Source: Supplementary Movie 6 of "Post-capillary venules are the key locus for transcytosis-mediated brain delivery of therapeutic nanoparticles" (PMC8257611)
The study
The authors inject liposome nanoparticles carrying an antibody against the transferrin receptor (RI7217) into the bloodstream of mice and film, through a cranial window over the somatosensory cortex, how different types of brain vessel handle them.

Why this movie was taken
It is part of the description of nanoparticle behaviour at vessel walls, here in a capillary in which blood flow is stalled. Red is most likely the Atto 550-labelled nanoparticles (RI7-L-A550); green is most likely FITC-dextran, which marks the vessel lumen. The movie's caption does not name the colours, the mouse strain or the time after injection. The main view shows the vessel; two insets enlarge the boxed regions, with white arrowheads marking places of interest. The printed clock runs from 00:00 to 11:40 (min:s), about 10 s per frame over 71 frames. Scale bar 10 µm (main view).

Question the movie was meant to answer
What do nanoparticles at the wall of a capillary do over time when the blood in it is not flowing?

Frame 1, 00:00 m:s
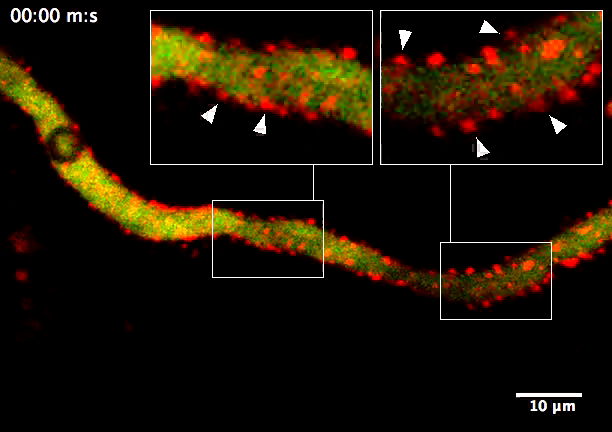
A brain capillary is a tube barely wider than a blood cell, walled by thin endothelial cells sealed with tight junctions and normally wrapped by pericytes and astrocyte endfeet, which are unlabelled here. Endothelial cells take up iron by binding transferrin at transferrin receptors on the luminal membrane and internalising it by clathrin-mediated endocytosis. RI7217 on the liposomes targets this receptor, so the particles may be captured, endocytosed and perhaps carried across.

The lumen, about 3-5 µm wide along most of its length, holds plasma carrying both FITC-dextran and what is probably a pool of unbound nanoparticles, since both signals overlap there. Discrete nanoparticle puncta already line both walls, and those over the lumen may sit on the upper or lower wall. They could be surface-bound or inside endosomes; the endothelium is too thin to tell. A dye-excluding ring with a brighter centre is probably an erythrocyte seen face-on, its thin middle letting plasma signal through. Its unsmeared outline fits stalled blood, though one frame cannot prove it. The dimmer stretches may be narrower or slightly out of focus.

Stalling removes shear and fresh particle delivery. The movie therefore asks whether wall-associated particles stay put, detach, move along the endothelium or enter the brain. Faint spots outside the vessel are not yet evidence of crossing.

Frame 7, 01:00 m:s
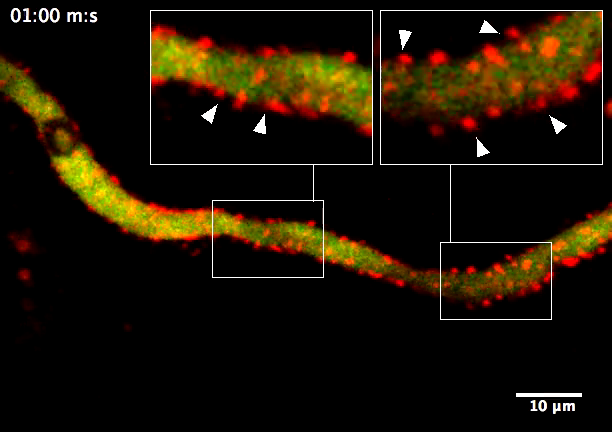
The stall is now well supported, but the blood is not motionless: the erythrocyte stays within the same few micrometres for a full minute, shuttling back and forth by about 1-2 µm between many of the frames and ending about 1.7 µm farther from the boxed segments. In flowing capillaries red cells typically cross this field in a fraction of a second. A small pressure difference that changes sign would do this. Its altered outline probably reflects tilting or gentle deformation.

The endothelium holds on to most of its nanoparticles. In the right-hand boxed segment nearly every wall punctum keeps its place and neighbours, which fits several antibodies per liposome engaging several transferrin receptors, or particles already inside endosomes. In the left-hand segment, one punctum becomes distinct between the arrowheads and stays fixed, while the one at the second arrowhead slides about 0.8 µm along the wall, away from it. With no flow to drag it, this could be a receptor-bound particle diffusing in the membrane or a vesicle moving inside the cell. I see no clear detachment or entry into brain tissue, and the spots outside the vessel shift by less than about 1 µm.

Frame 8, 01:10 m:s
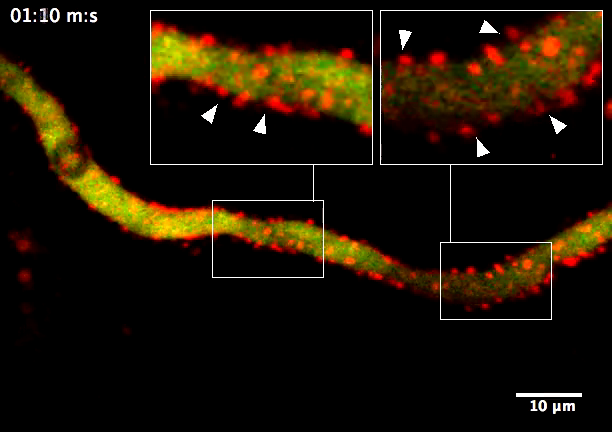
The stalled blood gives way slightly: the erythrocyte slips about 4 µm along the capillary toward the boxed segments, a larger step than any in the first minute, and FITC-dextran plasma fills the stretch it leaves. Neighbouring wall puncta keep their positions, so the cell moved rather than the tissue. If this is the same cell, its net displacement averages about 0.4 µm/s, against hundreds of µm/s or more typical of flowing capillaries. The cell is loose rather than lodged. A small pressure fluctuation across the blockage could have nudged it; the cause is not visible.

The endothelium keeps its nanoparticles as the cell squeezes past, consistent with firm attachment or internalisation. Puncta now visible against the dye-excluding cell are probably on the near or far wall, unmasked as bright plasma is displaced. In the left boxed segment, several puncta over the lumen become distinct while the right segment dims, which a slight focus change could explain, so I would not call this new binding. No entry into brain tissue is evident.

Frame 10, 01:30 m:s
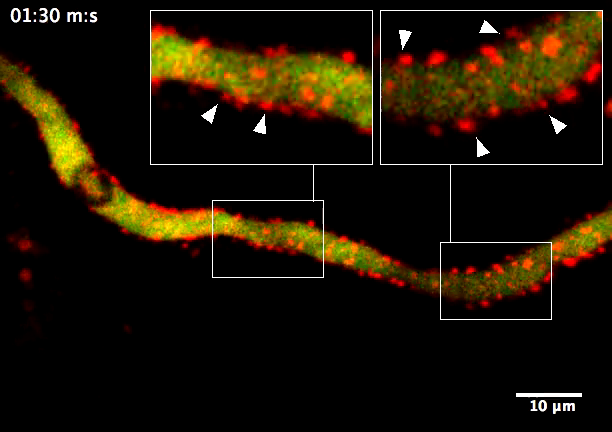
The residual driving pressure keeps pushing the erythrocyte the same way, then almost fades: the cell advances about 4 µm in the first 10 s, as in the previous step, but only about 1 µm in the next 10 s. Motion in one direction for some 20 s suggests a slow leak past an obstruction, or a slow pressure change, rather than the brief nudge I suggested. FITC-dextran plasma refills the wall stretch behind it. The erythrocyte nearly spans the lumen, so it probably moves like a loose plug, and its dye-excluding outline changes as it tilts or deforms.

The endothelium still keeps its nanoparticles: wall puncta stay in place as the cell passes, and most in the right boxed segment hold their positions. In the left segment, the elongated group beside the second arrowhead resolves into smaller puncta, shifted by less than about 1 µm. Local membrane diffusion or vesicle movement could do this, as could slight focus change. I see no convincing detachment, and spots outside the vessel stay put.

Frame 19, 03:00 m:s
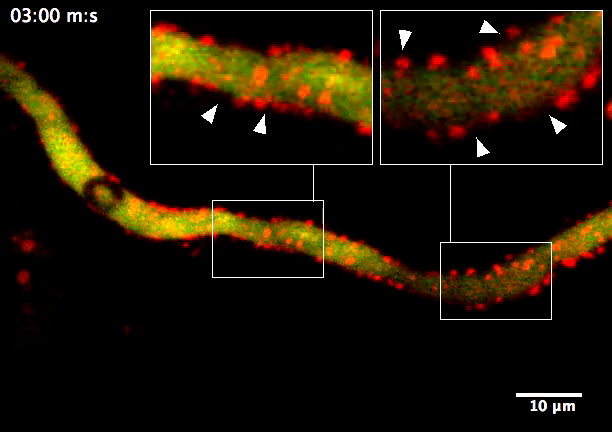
The blood shuttles back and forth, now over longer distances than in the first minute. The erythrocyte retreats about 5-6 µm over the first 30 s, returns even faster, passes its starting point by about 2 µm, then settles within about 1 µm from 02:30 to 03:00. This argues against the one-way leak I suggested: the pressure difference along the stalled segment seems to be near zero and to change sign. Slow changes in arteriole tone or flow in neighbouring capillaries could do this, but neither is visible.

The endothelium keeps its nanoparticles while the erythrocyte passes both ways, yet some travel along the wall. In the right boxed segment, a small punctum by the lower right arrowhead appears to glide about 1.3 µm along the wall between 02:10 and 03:00, roughly 0.03 µm/s, and joins the larger cluster beside it, which itself holds position; crowded neighbours leave its identity slightly uncertain. The punctum by the lower left arrowhead shifts about 0.6 µm. In the left segment, the punctum at the second arrowhead slides back by about 0.6 µm toward its fixed neighbour. These fit membrane diffusion or vesicle movement. A spot about 1 µm outside the lumen edge makes a sub-micron excursion at 02:00-02:20 and returns; I see no entry into brain tissue.

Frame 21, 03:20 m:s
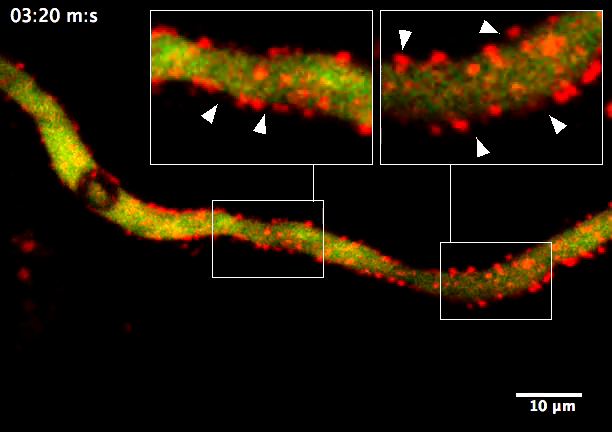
The stalled capillary is almost at rest. The erythrocyte stays put for the first 10 s, then slips back by about 0.7 µm, away from the boxed segments, so the pressures at the two ends probably remain nearly balanced.

The endothelium keeps its nanoparticles. In the right boxed segment, puncta on both walls shift together by roughly 0.2-0.5 µm and keep their spacing. This is better explained by slight tissue drift than by particles travelling along the membrane, and it means submicron shifts count only relative to neighbours. One punctum over the lumen there becomes distinct by 03:10 and persists, while the pair by the upper left arrowhead looks like one spot and then two again, so no lasting fusion or separation is shown.

In the left segment, the punctum that had enlarged shrinks again and its neighbours over the lumen fade. This weakens my earlier clustering suggestion: near- or far-wall particles moving slightly through focus would also fit. Nothing visibly enters the brain tissue.

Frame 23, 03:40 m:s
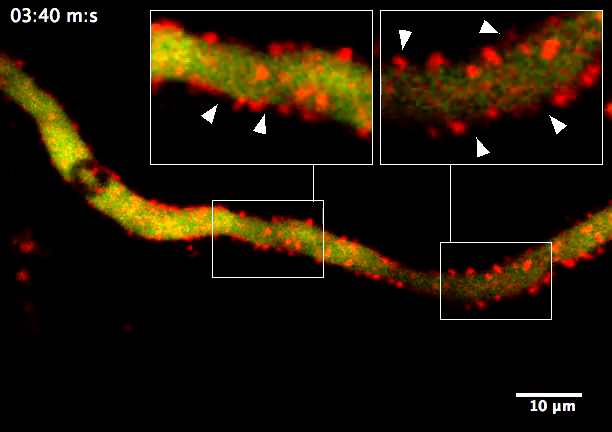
The capillary remains stalled, but its near-balance tips again: the erythrocyte creeps back about 0.7 µm in the first 10 s, then about 1.5 µm in the next, away from the boxed segments. It also loses its clean ring outline, probably tilting or folding as it moves, and puncta on the wall beside it stand out against the dye-excluding cell.

The endothelium retains most of its nanoparticles. In the right boxed segment, the main puncta shift together by about 0.3 µm, again fitting tissue drift. The punctum by the upper right arrowhead is present at 03:30 but almost gone by 03:40, while the cluster by the lower right arrowhead shrinks. Detachment or movement deeper into the cell is possible, but the plasma there dims too, so a focus change may explain it; later frames must show whether the punctum returns.

A bright spot about 1 µm outside the lumen edge, just before the left boxed segment, moves about 0.8 µm parallel to the vessel while the nearby wall does not shift. If it is a nanoparticle, it may lie in a thicker part of the endothelium, in a pericyte or in the perivascular space; it was already there at 00:00, so this is not a crossing caught in the act.

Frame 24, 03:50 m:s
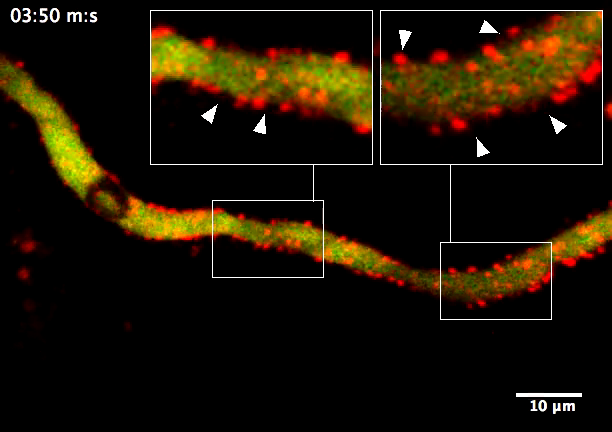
The pressure balance across the stalled segment reverses again: the erythrocyte moves about 4 µm back toward the boxed segments, more than undoing the retreat of the previous 20 s, at an average of about 0.4 µm/s. It regains its dark ring with a plasma-bright centre, so the irregular outline at 03:40 was a reversible tilt or fold of a flexible cell. FITC-dextran plasma refills the stretch behind it. This supports blood shuttling rather than flowing through.

The endothelium still holds its nanoparticles. In the right boxed segment, the punctum by the upper right arrowhead is back at its former place, and the cluster by the lower right arrowhead looks larger again as the plasma brightens. The detachment I considered at 03:40 is therefore unlikely; the particle probably slipped briefly out of focus, although rebinding cannot be excluded. In the left segment, the puncta by the second arrowhead keep their places. Just outside the capillary, the moving spot shifts about another 0.8 µm and merges with the dimmer one beside it, making roughly 1.6 µm in 30 s. That is movement outside the visible lumen, but nothing visibly leaves the wall for the brain tissue.

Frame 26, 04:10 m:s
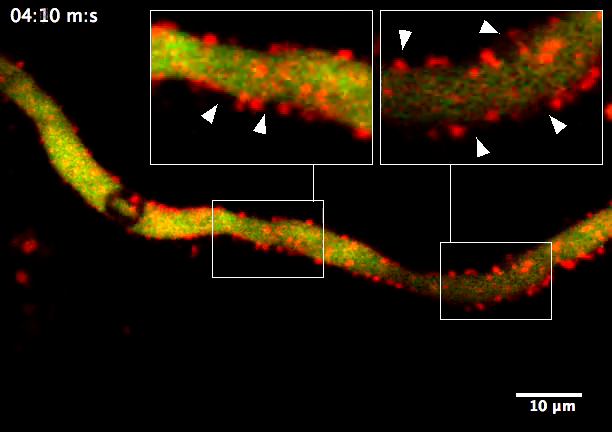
The stalled blood keeps shuttling, in larger steps than before. The erythrocyte advances about 6 µm toward the boxed segments in the first 10 s, then falls back about 3 µm, so the pressure difference probably reversed again within 20 s. Its dye-excluding outline is distorted while advancing and becomes more compact around a plasma-bright centre as it retreats, consistent with a flexible cell tilting or folding in a tight tube.

The endothelium still holds its nanoparticles: puncta persist along the wall stretch the cell crosses twice, and the bright one beside it at 04:10 shows no sign of being swept along.

In the right boxed segment, most puncta shift together by about 0.4 µm, again fitting tissue drift. The punctum by the upper right arrowhead fades once more and the lower right cluster shrinks as the plasma dims. This repetition of the 03:40 pattern strengthens the focus explanation over detachment. The left segment's wall puncta stay put, and nothing visibly enters brain tissue.

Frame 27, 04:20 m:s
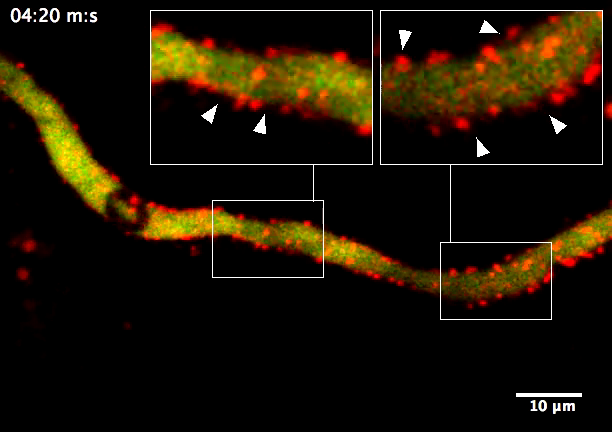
The stalled segment comes almost to rest again. The erythrocyte's leading edge advances only about 0.5-0.8 µm toward the boxed segments while its trailing edge hardly moves, after jumps of several micrometres in the preceding intervals. The pressures at its two ends are probably nearly balanced for now, though earlier reversals argue against a lasting equilibrium. Part of this small shift could be tissue drift.

The endothelium still holds its nanoparticles. In the right boxed segment, most wall puncta move together by about 0.4-0.5 µm, largely undoing the previous shift and keeping their spacing. The punctum by the upper right arrowhead becomes distinct again at its usual place; this second fade and return makes loss from the wall still less likely than a focus change. In the left segment, the pair by the second arrowhead persists, while puncta over the lumen stand out better as plasma dims, which does not show new binding. Nothing visibly enters brain tissue.

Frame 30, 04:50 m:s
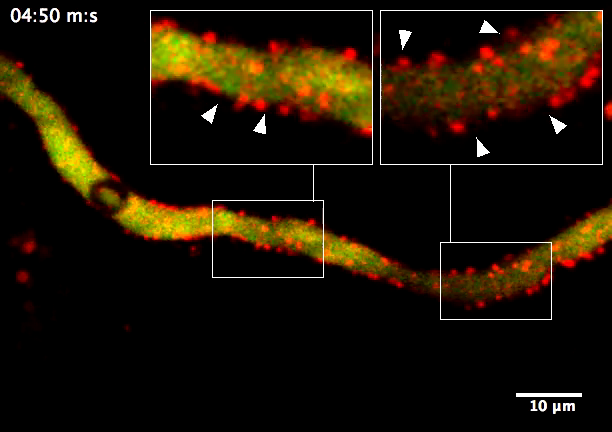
The pressure balance tips again. The erythrocyte falls back nearly 4 µm, away from the boxed segments, in two steps: about 2.5 µm in the first 10 s and nearly 2 µm in the last, with a slight rebound of about 0.5 µm between. The near-rest at 04:20 was therefore only a pause in the shuttling. The cell also regains a compact dye-excluding ring with a plasma-bright centre, probably by relaxing or turning, while FITC-dextran plasma follows into the lumen it vacates.

The endothelium still holds most of its nanoparticles. One bright punctum beside the cell stays put until 04:40 as the cell retreats, but is no longer distinct at 04:50; masking by returning plasma, defocus or detachment could explain this. In the left segment, an upper-wall punctum beyond the arrowheads shifts steadily along the wall, about 0.5 µm relative to its neighbour. That exceeds shared tissue drift and fits membrane diffusion or vesicle movement, though unresolved neighbours could mimic it. In the right segment, the punctum by the upper left arrowhead dims in place, not yet evidence of loss. Nothing visibly enters brain tissue.

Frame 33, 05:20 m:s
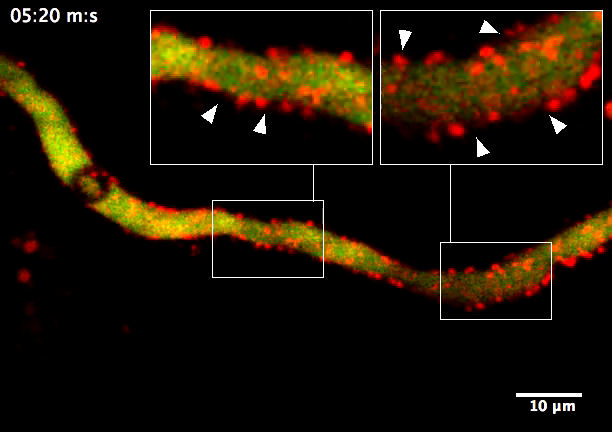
The pressure imbalance keeps drawing the erythrocyte away from the boxed segments, but after a pause: it barely moves (under about 0.5 µm) until 05:00, then slips back about 1.5-2 µm in each of the next two 10 s steps. Its dye-excluding ring is round at first and looks shorter and irregular by 05:20, consistent with a flexible cell tilting or bending, while FITC-dextran plasma fills the stretch it leaves.

The endothelium keeps its nanoparticles. One upper-wall punctum beside the erythrocyte holds its place throughout, and others stand out as the cell arrives, probably because it displaces bright plasma rather than because new particles bind. In the right boxed segment, the single punctum by the upper right arrowhead resolves into two fainter ones, about 1 µm apart by 05:20: one stays near the original place and the other moves outward along the wall. It was probably an unresolved group whose members separate by membrane diffusion or on different vesicles. The punctum by the upper left arrowhead brightens again, so its earlier dimming was not loss. In the left segment, the upper-wall punctum that had shifted now moves no further than its neighbours. Nothing visibly enters brain tissue.

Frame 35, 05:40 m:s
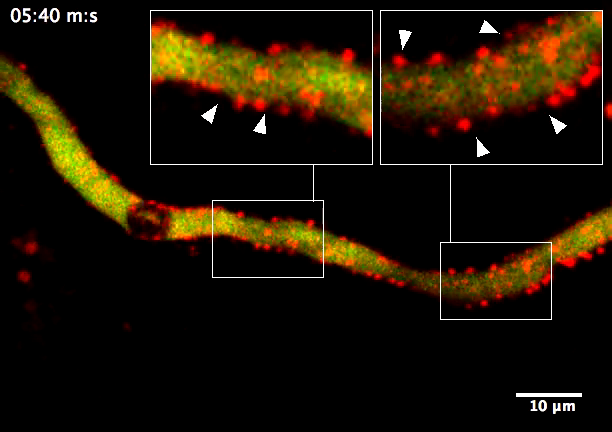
The pressure balance flips again and drives the largest displacement between frames so far: the erythrocyte barely moves until 05:30, then travels about 10 µm back toward the boxed segments by 05:40, at roughly 1 µm/s. That undoes the preceding retreat, so the blood is still shuttling rather than flowing through. The cell now nearly spans the lumen as a broad dye-excluding ring, probably because it has turned more face-on or unfolded.

The endothelium holds its nanoparticles even during this faster passage. The upper-wall row beside the cell's new position persists, and one punctum survives at the site it left; its fainter neighbours are probably hidden by returning plasma.

In the right boxed segment, the punctum by the lower left arrowhead moves about 0.5 µm along the wall in two similar steps, widening the gap to its neighbour, which tissue drift alone would not do. Membrane diffusion or vesicle movement would fit. The left segment's wall puncta keep their arrangement, and nothing visibly enters brain tissue.

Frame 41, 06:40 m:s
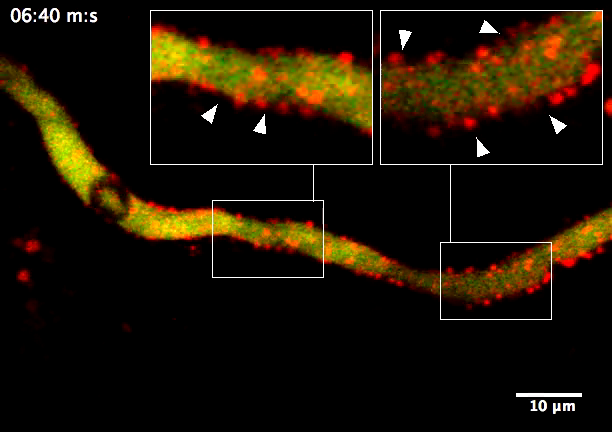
The pressure imbalance reverses again and draws the erythrocyte about 7 µm away from the boxed segments, in two pulses: some 4 µm by 06:00, then near-rest with sub-micron back-and-forth, then about 3 µm in the last 10 s. The shuttling continues without sustained flow. The cell's dye-excluding ring narrows around a slit-like plasma centre, then opens somewhat, probably as it tilts and relaxes.

In the right boxed segment, the punctum by the lower left arrowhead creeps another 0.4-0.5 µm or so along the wall, away from its nearest neighbour on one side and toward the next on the other. It apparently continues its earlier course although the blood has reversed, so plasma drag is an unlikely cause. Membrane diffusion or transport of a vesicle inside the endothelial cell remain possible; this short track cannot separate them.

Most other wall puncta, including one beside the erythrocyte, stay put within small shifts. Nothing visibly enters brain tissue.

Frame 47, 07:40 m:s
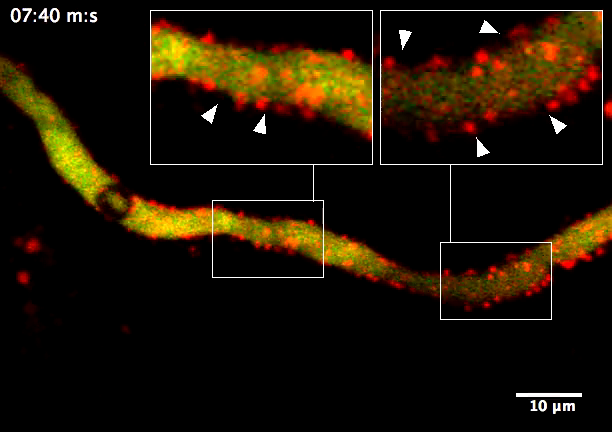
The pressure imbalance reverses twice within this minute, so the blood makes a round trip. The erythrocyte advances about 5 µm toward the boxed segments in the first 10 s, creeps another 1 to 1.5 µm, rests until 07:10, then retreats in two steps of 2-3 µm with a near-pause between. It ends within about 1 µm of its start. In other mouse cortex studies, arterioles oscillate near 0.1 Hz, close to one cycle per frame here, so undersampling could create some of these jumps and pauses.

The endothelium keeps its nanoparticles through both passages, and upper-wall puncta stand out each time the dye-excluding cell covers that stretch.

In the right segment, the punctum by the lower left arrowhead no longer creeps; its earlier run was therefore short, favouring local diffusion over sustained vesicle transport. The one by the upper left arrowhead instead edges about 0.5 µm along the wall, away from its neighbour, beyond the shared drift. Nothing visibly enters brain tissue.

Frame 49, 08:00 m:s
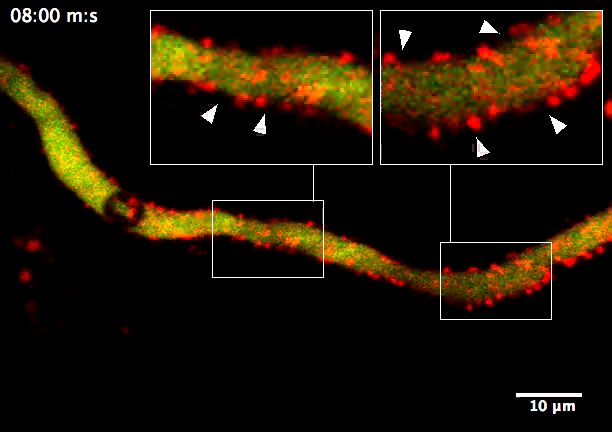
The pressure balance reverses once more: the erythrocyte slips about 2 µm away from the boxed segments by 07:50, then returns about 4 µm, for a net advance of roughly 2 µm. The retreat seen before 07:40 therefore ran on briefly before turning, and the blood still shuttles without net flow. The cell keeps a plasma-bright centre throughout, and puncta stand out against its new position, most likely wall particles unmasked as it displaces plasma.

The endothelium holds its nanoparticles. In the right boxed segment, most puncta shift together by about 0.3-0.5 µm. The row beyond the lower right arrowhead brightens into a continuous streak, and a pair on the upper side also merges. Clustering is possible, but the plasma brightens there too and the segment looks slightly wider, while the left segment looks slightly narrower. A small focus or tissue shift explains all of this more simply, so lasting fusion needs later frames. Nothing visibly enters brain tissue.

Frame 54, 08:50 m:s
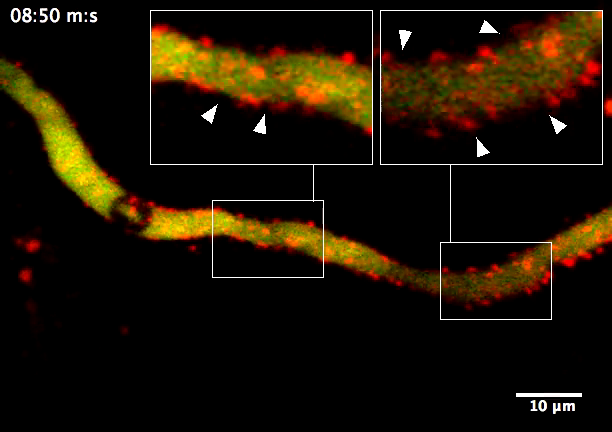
The pressure balance now flips at almost every step. The erythrocyte is nearly still until 08:10, retreats about 3 µm, advances 4-5 µm toward the boxed segments by 08:30, falls back 2-3 µm, then edges forward about 1 µm. Its net gain is only about 1 µm, so blood still shuttles without net flow. Alternation this quick fits undersampled vessel-tone oscillations, though a slower irregular cause is possible.

The endothelium holds its nanoparticles. In the left segment, one punctum over the lumen stays put from 08:10 to 08:50; a particle floating in the shifting plasma should not, so it is probably on the near or far wall. The pair near the second arrowhead draws together into an elongated group by 08:30-08:50, which fits local diffusion or unresolved neighbours.

In the right segment, the 08:00 streaks separate into puncta again, so no lasting fusion occurred. The punctum by the lower left arrowhead fades and smears as the whole segment dims, suggesting defocus rather than detachment. Nothing visibly enters brain tissue.

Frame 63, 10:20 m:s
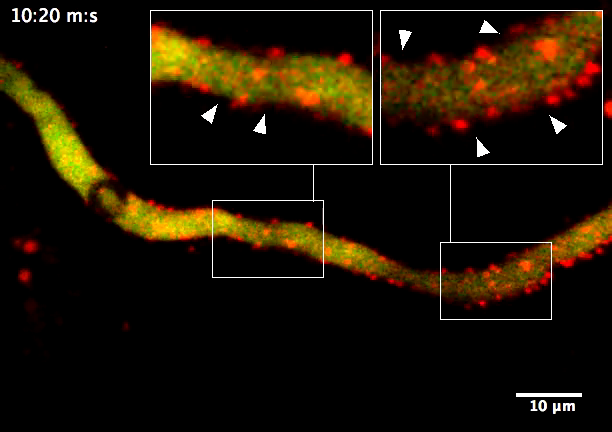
The pressure difference still alternates, then eases. The erythrocyte rests until 09:00 and advances about 1.5 µm at 09:10, when a second dye-excluding region, probably another blood cell, comes into view at the far end behind the plasma and is gone again 10 s later. The erythrocyte then falls back about 6-7 µm by 09:50, rebounds about 2 µm by 10:00 and ends about 1 µm short of there. The plasma and the cells at its two ends move as one train. The erythrocyte keeps a dye-excluding rim and a plasma-bright centre.

In the left segment, the mobile nanoparticle of the pair by the second arrowhead continues along the wall, about 0.7 µm by 10:00, until it overlaps the neighbour that has stayed in place; the two now look like one compact cluster. A punctum over the lumen nearby stays fixed, so shared drift cannot explain this. Membrane diffusion or movement of an endosome is likely, and true clustering cannot be told from overlap. Beyond the arrowhead, another lower-wall punctum fades; detachment or defocus could explain it.

In the right segment, the punctum by the lower left arrowhead is sharp again, about 0.5 µm back along the wall, supporting defocus over detachment at 08:50. A punctum newly distinct over the lumen may likewise have come into focus rather than newly bound. Nothing visibly enters brain tissue.

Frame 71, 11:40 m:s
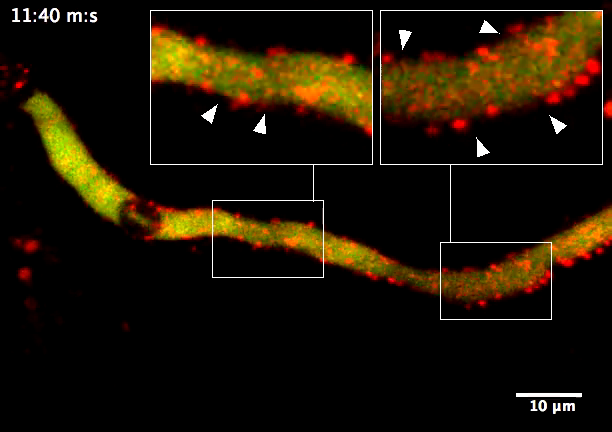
The pressure balance tips once more after a quiet spell: the erythrocyte stays within about 1 µm until 11:10, then advances some 3 µm toward the boxed segments by 11:30 and about another 2 µm by 11:40. At the far end of the capillary, the dye-excluding region seen at 09:10 returns behind the plasma at 11:30, and the plasma edge follows by roughly 3.5 µm in the last step, so cells and plasma move together like a train.

The incoming dark region is probably a blood cell carrying nanoparticles. Its brightest punctum at 11:40 lies where none as bright had been seen before, and a bright one near the edge of view at 11:30 sits about as far back as the plasma edge advanced, so it seems to ride in with the cell. A leukocyte fits: in another movie of this study, dark cells in venules carry clusters of the same particles. Without a cell marker this stays probable. Fainter puncta there may belong to the wall.

Most wall puncta in both boxed segments persist, with the left cluster near its 10:20 position. The lumen-overlying punctum in the right segment breaks up and fades, so focus remains likelier than binding. Over nearly 12 minutes, I see retention at the wall together with slow movement of some particles along it, but no clear entry into brain tissue.

